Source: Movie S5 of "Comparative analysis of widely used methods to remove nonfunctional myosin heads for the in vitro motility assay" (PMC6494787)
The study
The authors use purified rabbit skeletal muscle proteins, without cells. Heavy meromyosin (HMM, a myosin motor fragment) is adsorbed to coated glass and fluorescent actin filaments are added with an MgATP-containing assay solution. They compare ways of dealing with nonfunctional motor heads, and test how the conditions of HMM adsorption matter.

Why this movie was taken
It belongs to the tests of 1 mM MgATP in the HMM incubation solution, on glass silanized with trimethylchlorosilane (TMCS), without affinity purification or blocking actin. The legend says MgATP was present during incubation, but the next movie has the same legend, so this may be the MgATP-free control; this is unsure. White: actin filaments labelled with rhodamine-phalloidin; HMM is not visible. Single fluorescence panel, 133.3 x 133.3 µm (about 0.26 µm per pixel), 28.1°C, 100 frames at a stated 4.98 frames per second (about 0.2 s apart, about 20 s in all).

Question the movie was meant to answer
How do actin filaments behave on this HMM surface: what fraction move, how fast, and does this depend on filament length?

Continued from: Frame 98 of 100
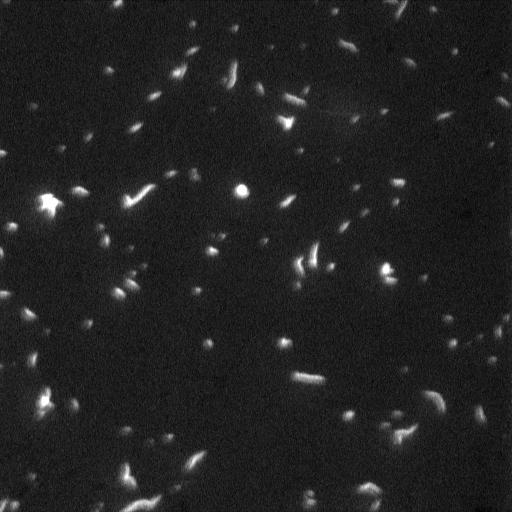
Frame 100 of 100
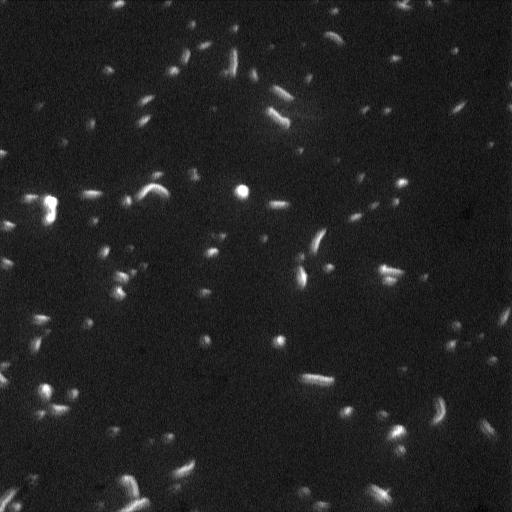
Working HMM heads reopen several tangles in this last 0.4 s. The upper-central knot pays out up and to the left into a nearly straight filament of about 7 µm, while its 6 µm neighbour slides on at about 9 µm/s. The bright knot beside the fixed 3 µm rod, packed for more than 6 s, opens into a filament lying along the rod, which still does not move.

The thrice-redirected left filament curves rightward into an arc and leaves a short piece at its catch site, the place where one had been stuck before it arrived, so it is more likely that tethered piece than a fragment. The large left-edge knot is only starting to unwind, the round ball above centre stays closed, and a lower-right filament packs up.

A straight 9 µm filament below centre manages only about 6 µm/s, probably dragged by weak tethers.

Overall, nearly all filaments above 4 µm move in any given second. Free ones above about 2 µm run near 9 µm/s with little length dependence; shorter ones are slower and more often stuck, but arrest and recovery recur at every length that moves. This movie alone cannot show whether ATP during incubation mattered.

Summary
HMM heads fixed on glass bind actin, stroke and release it using ATP, and each filament's polarity sets its sliding direction. From the first 2 s, filaments slid in many directions, often near 9 µm/s when unhindered, which excludes bulk flow. Leading ends repeatedly caught, probably on ATP-insensitive heads, while heads behind kept pushing. The actin then buckled, ringed or packed into a knot, typically within about 0.6 s. Many knots paid out again in 0.2–0.8 s, often in a new direction, as with the large coil released before 3 s and the knot paid out in reverse near 10 s. Others lasted for seconds, one beside the fixed rod for more than 6 s. A 13 µm filament slid freely near 17 s, jammed by 18 s and was recovering by 18.5 s. One left-side filament was arrested and redirected three times between about 14 and 19.5 s. Most apparent breaks proved to be short filaments meeting or crossing long ones, and no clear severing was seen. Several specks and a 3 µm rod stayed fixed for all 20 s. Arrest and recovery were still continuing at the end.

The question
The movie answers most of this. In 1 s stretches of tracked actin, about 40% of pieces under 1 µm moved faster than 1 µm/s net, against 78% at 1–2 µm, 84% at 2–4 µm and at least 97% above 4 µm. These are not counts of different filaments, and a long filament collapsing into a knot still counts as moving. Median free speed was about 6.5 µm/s under 1 µm, 8 at 1–2 µm and 9 at 2–7 µm, and slightly lower, 8.3, above 7 µm. So both the chance of moving and the speed rise with length up to a few micrometres, then level off. Length does not prevent arrest: filaments up to 13 µm jam (frames 85–94). Slight defocus late in the movie makes short lengths less certain. The companion movie with the same legend has nearly three times as many tracked objects, and its free filaments run at only about 5.5 µm/s; the standard surface without purification or blocking actin reaches about 9. Since it is unclear which surface received ATP, and each is a single movie, the effect of ATP during incubation stays open.

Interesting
1. Caught filaments often leave along a reversed path. A leading tip may bend around and engage heads facing the other way. Moderately sure of the reversals, less of the mechanism; polarity-marked, two-colour filaments would test it.

2. Some filaments catch repeatedly while neighbours slide past the same spots. Dead heads may be sparse surface points, or some filaments may carry their own defect, such as bound dead HMM. One catch fell where a short piece had been stuck for about 2 s, which favours surface points, but that is one case. Mapping arrests by place and by filament, with labelled HMM, would separate these.

3. Packed knots last from under 0.5 s to more than 6 s, becoming steadily rarer with duration and without a clear gap, besides pieces fixed for the whole movie. Brief catches may be single tethers broken by motor force, and long ones several tethers together. In related work, 1–10% of rigor-like heads is said to be enough to stop sliding altogether [PMC11445438], and 0.01% of a slowly releasing mutant myosin made sliding intermittent [PMC5524339], so such heads are probably scarce here. Arrest-duration distributions at different dead-head densities, before and after affinity purification or blocking actin, would test it.

